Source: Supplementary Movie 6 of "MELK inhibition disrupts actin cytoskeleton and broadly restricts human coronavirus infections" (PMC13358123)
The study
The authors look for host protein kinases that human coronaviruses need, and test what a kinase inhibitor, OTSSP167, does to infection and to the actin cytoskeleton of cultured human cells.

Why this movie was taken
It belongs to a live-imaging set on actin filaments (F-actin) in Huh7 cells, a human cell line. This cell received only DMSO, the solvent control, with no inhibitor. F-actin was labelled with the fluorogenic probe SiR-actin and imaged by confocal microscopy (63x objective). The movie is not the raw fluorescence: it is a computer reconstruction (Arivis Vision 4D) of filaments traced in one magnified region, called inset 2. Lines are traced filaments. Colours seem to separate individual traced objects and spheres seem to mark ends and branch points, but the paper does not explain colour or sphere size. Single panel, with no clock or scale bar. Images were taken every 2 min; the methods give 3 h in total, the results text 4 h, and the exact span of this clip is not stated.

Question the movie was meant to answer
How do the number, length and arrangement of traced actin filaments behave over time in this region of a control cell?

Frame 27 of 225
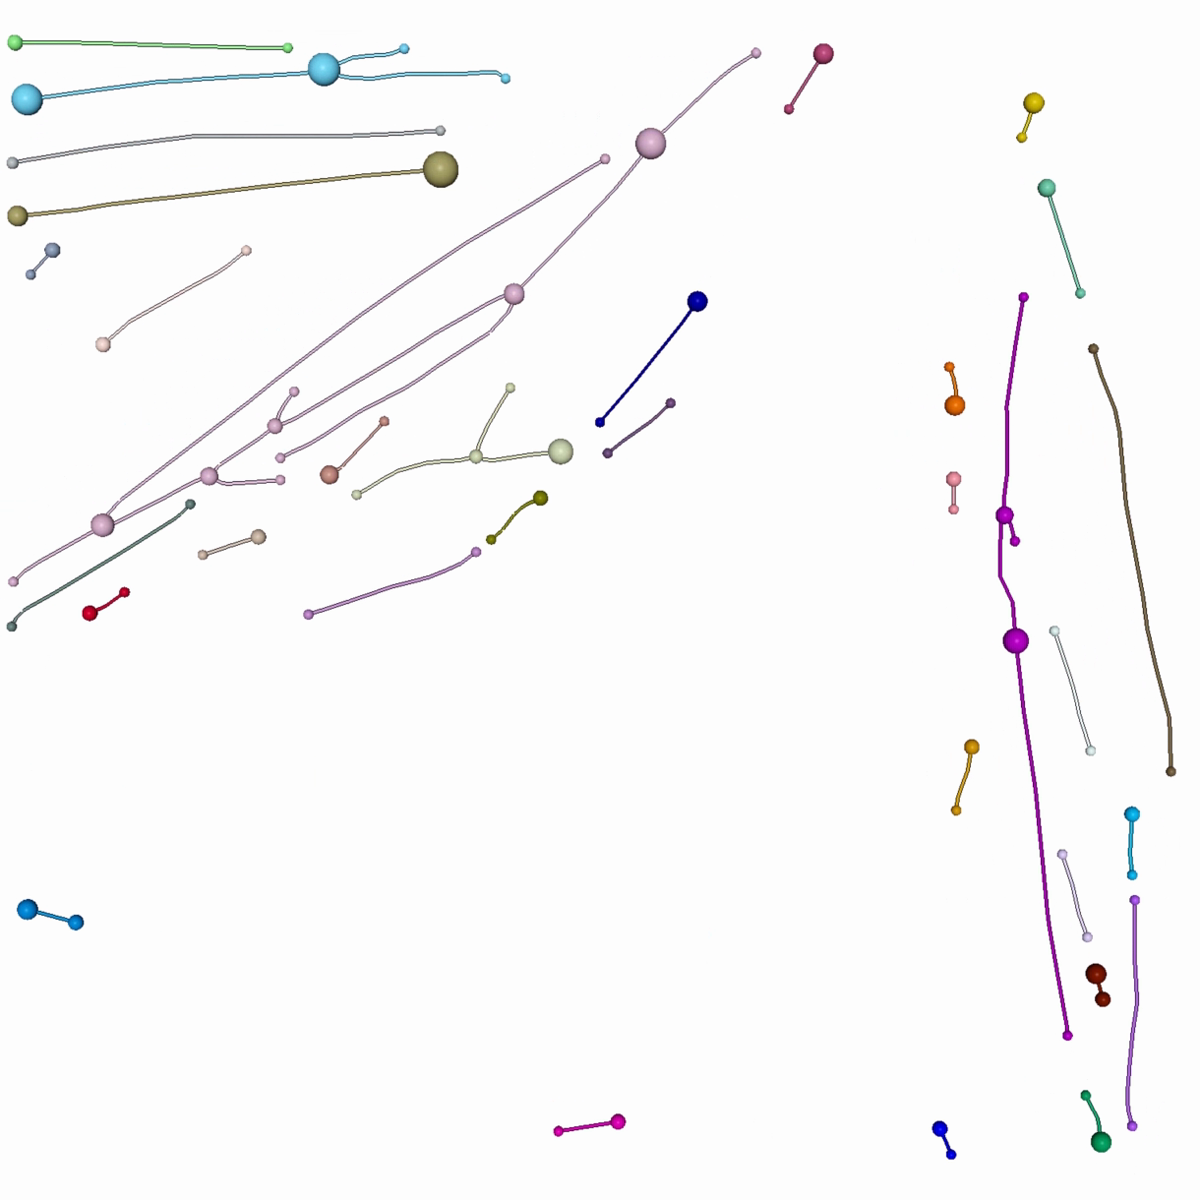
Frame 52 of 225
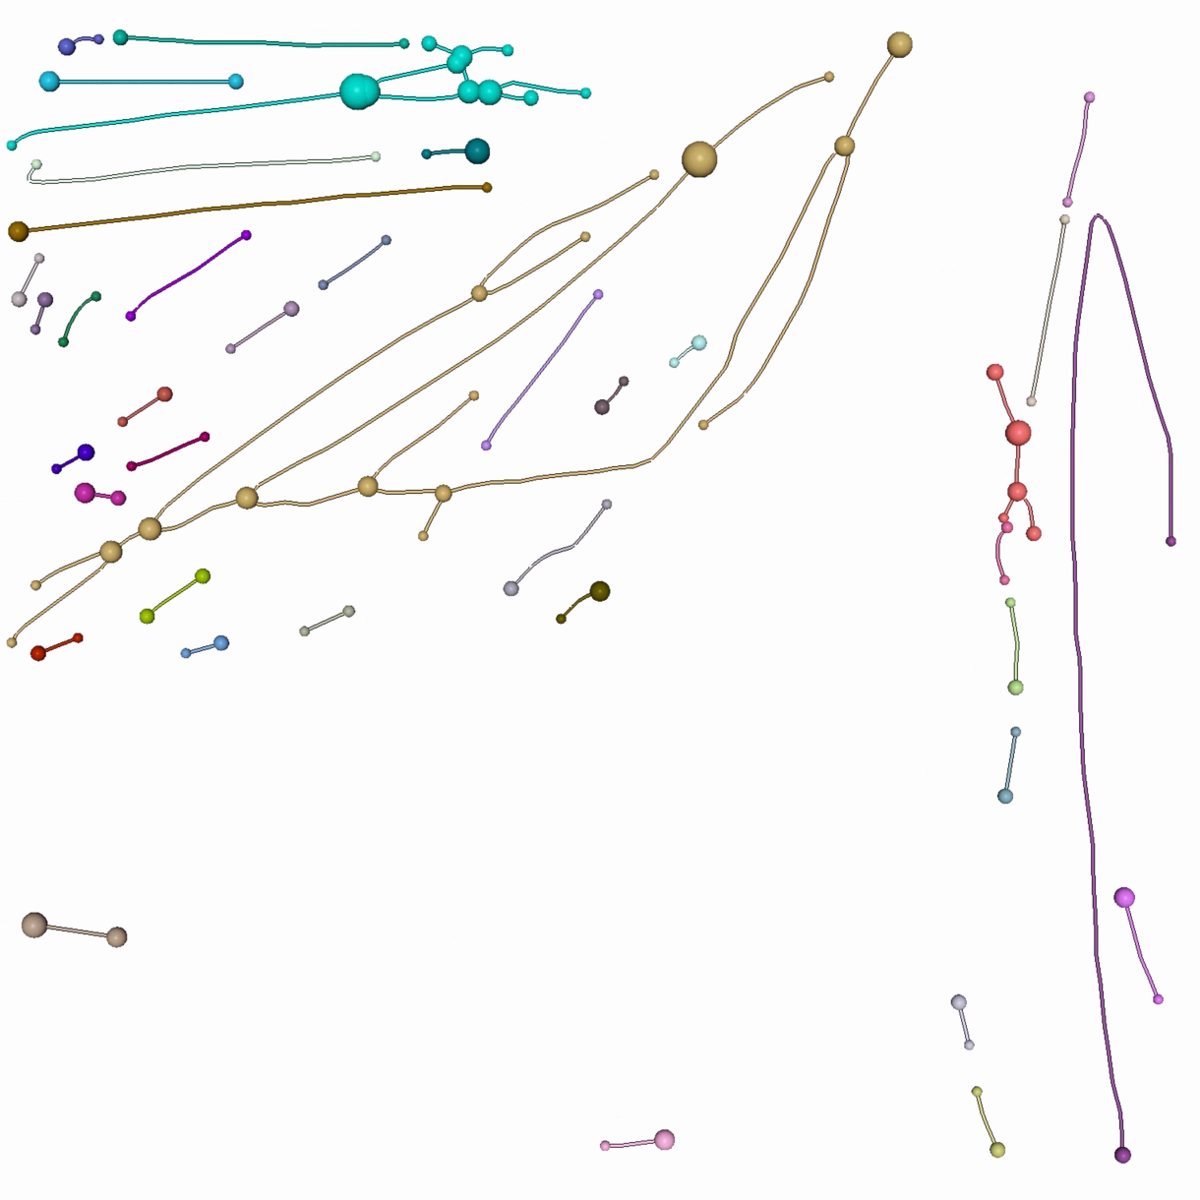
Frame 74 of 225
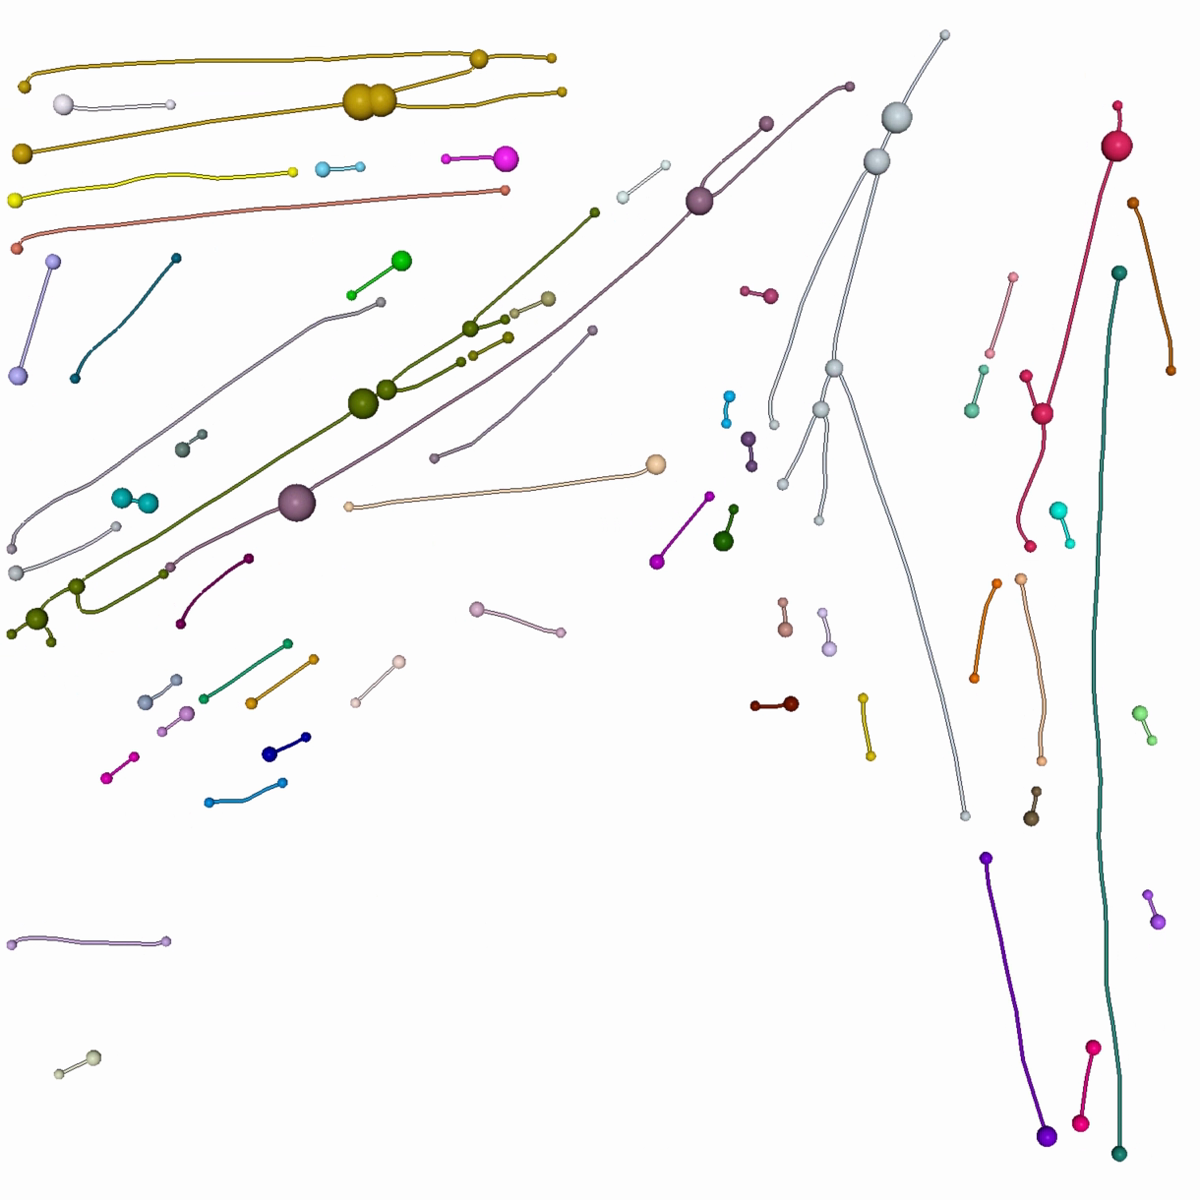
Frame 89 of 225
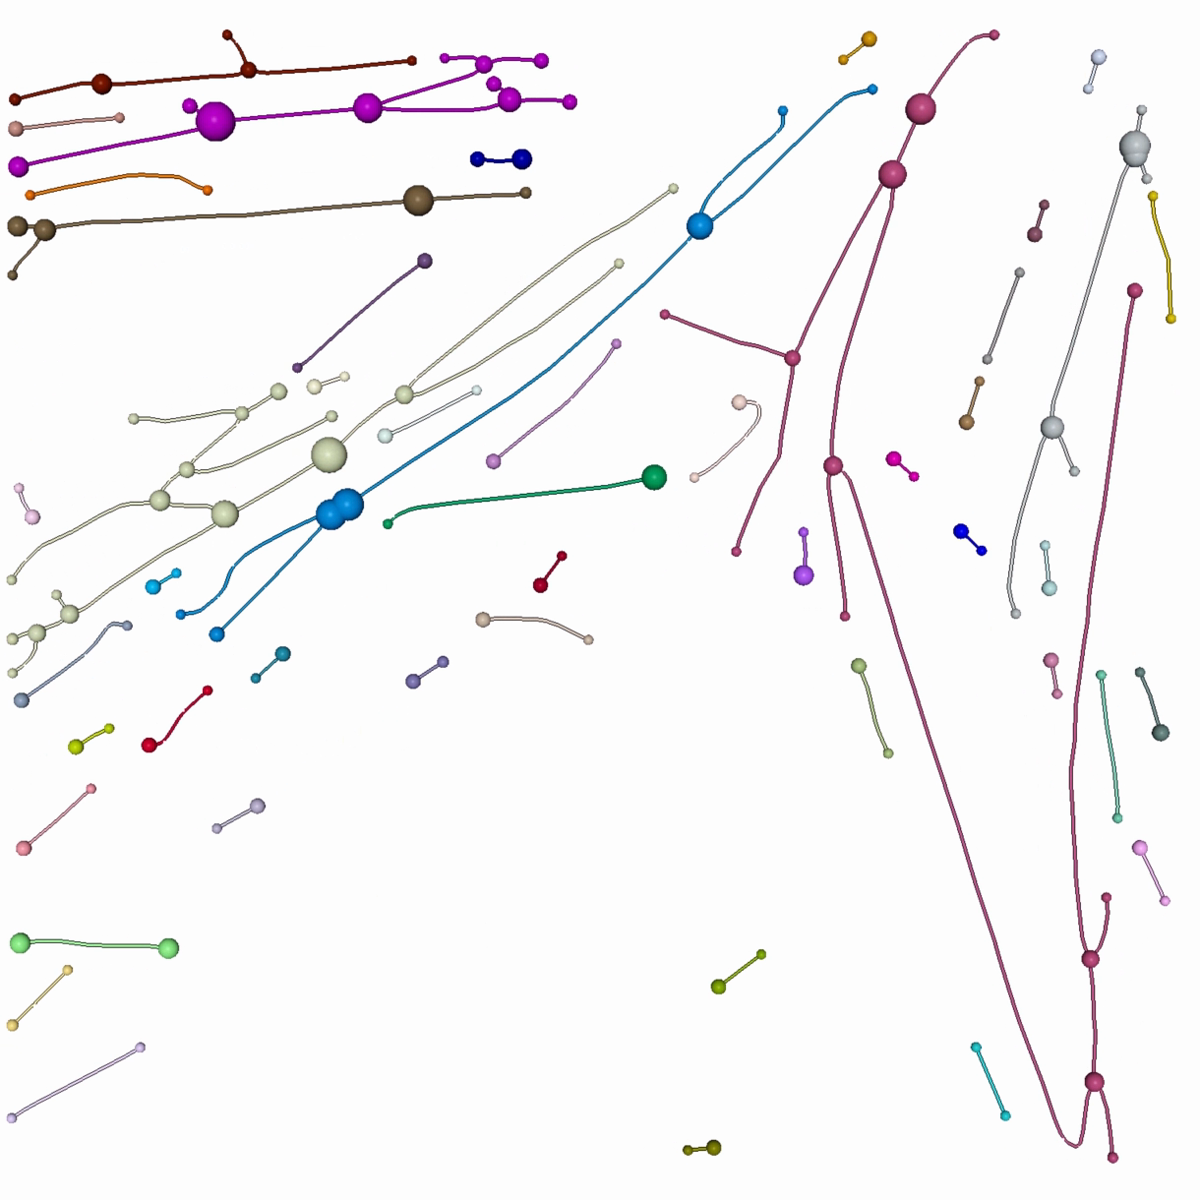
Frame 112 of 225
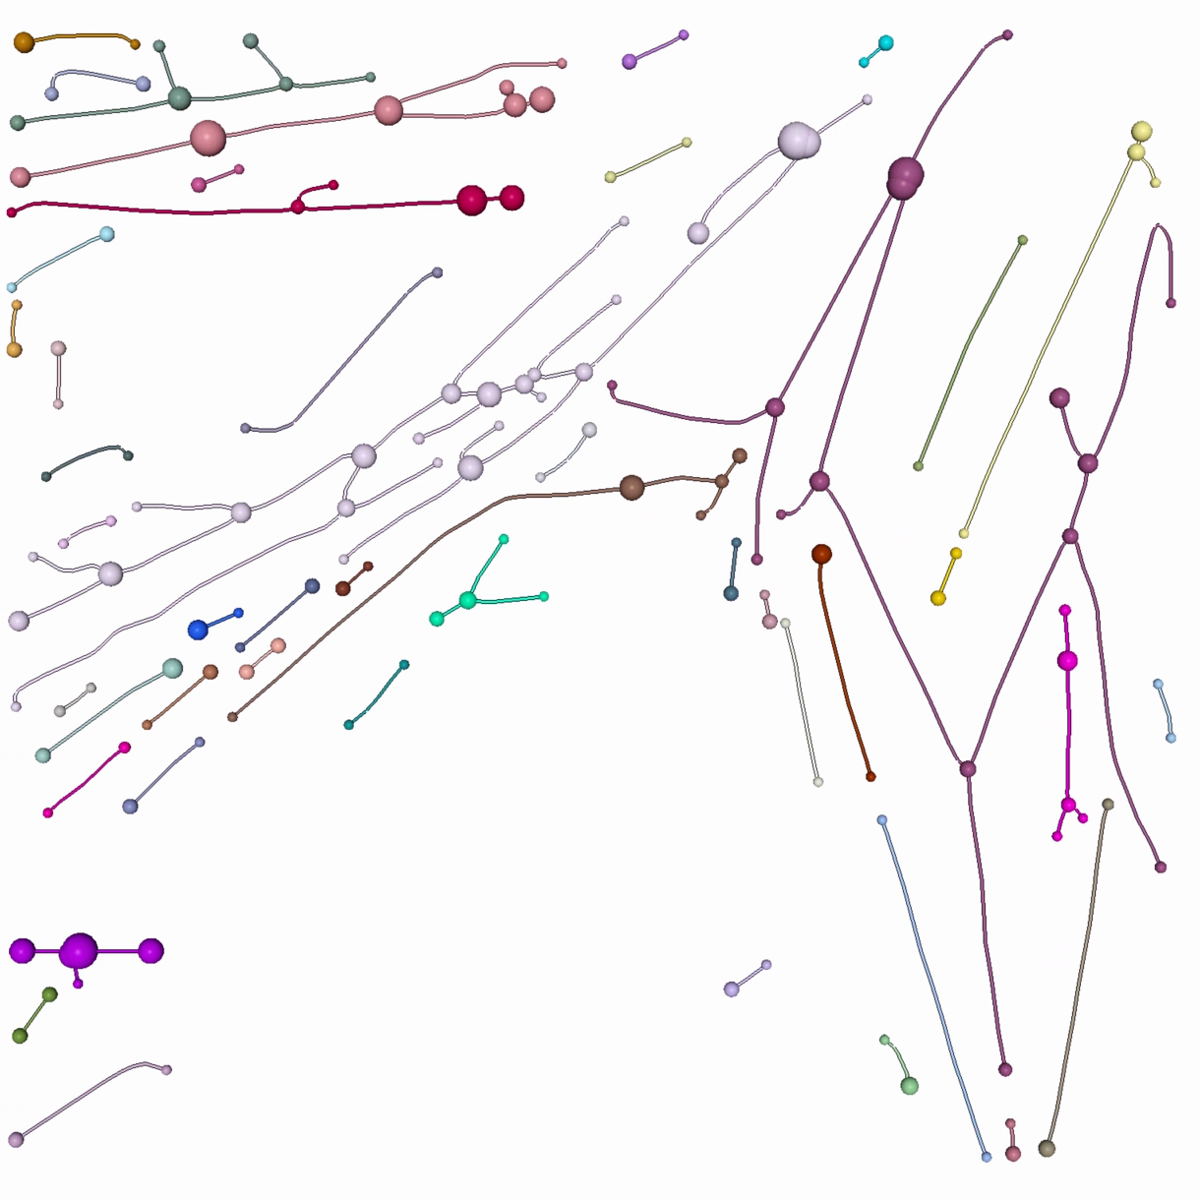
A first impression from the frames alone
One spot in the actin network stays fixed to the substrate for nearly the whole movie while bundles sweep past it. Seen: a thick terminus (large sphere) caps the small horizontal rod at frame 27. It recurs at almost the same place at frames 74, 89, 129, 137, 139, 145, 182, 184, 190-202 and 212. Around frames 162-164 the fork bundle passes through that place and the thick node sits on the fork; later the fork has moved on and the node is again the end of a side arm. Its early displacement (frames 27-77) resembles that of an isolated rod at the lower margin, so that part is probably stage drift. The notes treat the early rod and the late upper rod as separate structures. Inference: they may share one anchor, such as a focal adhesion or stable actin node that captures and releases passing bundles. Known: stress fibres end at adhesions that can stay put while actin flows over them. Sphere size is unexplained, so the thickness reading is tentative, and some sampled frames lack the node.

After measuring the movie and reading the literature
A fixed fibre tip outlasts one passing bundle
In one untreated human liver-derived cell, the thick end of one actin fibre stayed within roughly half to one micrometre of one place for the second half of a three-hour film while one heavy actin bundle moved several micrometres across it, as expected if the fibre end is held to the dish by an adhesion.

This is one fibre tip, crossed by one thick bundle, in one control cell. What the anchor is made of, and whether bundle and tip touch, could not be tested: there is no adhesion label and no z-stack.

The reader saw, in a computer tracing, a thick node returning to one place while bundles rearrange around it, and guessed that an early rod and a later rod share one anchor. I checked this in the raw fluorescence of the same region (Supplementary Movie 5).

The node is real. In the tracing a thick sphere lies within about 1 um of the spot in 51% of 91 time points, against a mean of 4% and maximum of 16% at 36 displaced positions. In the raw film it is the swollen end of a stress fibre. Most of its movement in the first hour is motion of the whole field; about 0.7 um remains. In the second half its measured position spreads over at most 0.8 um, and mostly about 0.3 um, in the frames where it can be matched.

Meanwhile a heavy bundle comes from the left. At 96-101 min the two are merged. At 106-120 min the tip pokes out on the far side, and after about 144 min the bundle lies beyond it, separated by a dip in brightness. The bundle has moved 3.4-5.5 um. Matching is poor at about 125-135 min, so sameness there is judged from position and shape on either side.

The reader's first idea, one structure throughout, is supported. The second, that the spot captures and releases bundles, is not. In 6 of 6 time points the bundle shows no lag at the spot, and lags of 2-6 pixels put into the same images are recovered. Holds shorter than the 4.85 min frame step would be missed. The bundle does stop soon after, but along its measured length and together with its neighbours.

The simplest account is a stress fibre held at a substrate adhesion with another bundle moving across it. The spot is not unique: other rod ends persist, though some drift by about 1 um. In a second control region, two tips persist under thin fibres but shift about 1.6 um, so the full event is not repeated (0 of 2 other regions).

The paper's passages and figure do not mention it. Fig. 4d jumps from 60 to 180 min, leaving out the crossing. Adhesion-held fibres with moving arcs are well described, ending in connection and fusion (PMC4714978). A clean pass-over is a small variation, seen once. Adhesion co-label with z-stacks would decide it.

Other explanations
1. Different objects at the same place before and after: about 10%. For: identity is weak at about 96-101 and 125-135 min. Against: the tip lies on the far side of the bundle in frames 67-76 and on the near side from about frame 88, at the same position and orientation.
2. Spot holds and releases bundles: about 7%. For: bundle and rod are joined in the trace, and thin strands leave the tip in frames 79-94. Against: no lag in 6 of 6 time points, with a working positive control. Holds under 4.85 min are not excluded.
3. Bundle passes at another height without contact: consistent with the best explanation; cannot be told from sliding contact without z (pinhole 1 AU).
4. Static speck or probe aggregate: about 3%. Against: it is the end of an elongated rod, brightens gradually, and moves with the field early on; real specks in the field wander.
5. Tracing artefact: under 2%; it is in the raw fluorescence.
6. Stage drift: explains most of the early displacement, not the later stability.

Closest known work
PMC4714978 (passages opened), the nearest: in U2OS cells, dorsal stress fibres are held at focal adhesions while arcs flow centripetally, connect to them and fuse. Same: moving bundles against adhesion-held fibres. Different: there they connect and fuse; here one thick bundle passes over one tip and separates, in Huh7. That single observation is all that is left as new.
PMC7877910 (passages opened): summarises arc flow and disassembly of perpendicular dorsal fibres, and shows pre-existing adhesions shared by discrete bundles; nearest to the shared-anchor idea, no pass-over in the passages read.
PMC3718327 (passages opened): stress-fibre subtypes and fusion; no crossing in the passages read.
PMC3312244 (passages opened): focal adhesions couple only transiently to flowing actin; same principle at molecular scale.
PMC8610420 (abstract only, not opened): stress-fibre adhesions that stay stationary while Drosophila cells move.

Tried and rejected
Capture by the spot: tested by ridge straightness in 6 time points with inserted lags as positive control, not found. Uniqueness of the spot: rejected, other thick rod ends in inset 2 also persist, but not all are equally still. After field correction, from 72 min to the end, one top rod end moved 4 px in x, another 17 px (1.1 um) and the lower-left one 17 px (1.1 um). Independent repeat in inset 1: rejected as a full repeat, since its two tips shift about 1.6 um. Long-template tracking after 91 min and automatic edge finding in merged frames: rejected. Tile-median y correction after the first hour: rejected, because rod ends then show a common upward motion; raw positions are given instead. One script gave no output and was replaced.

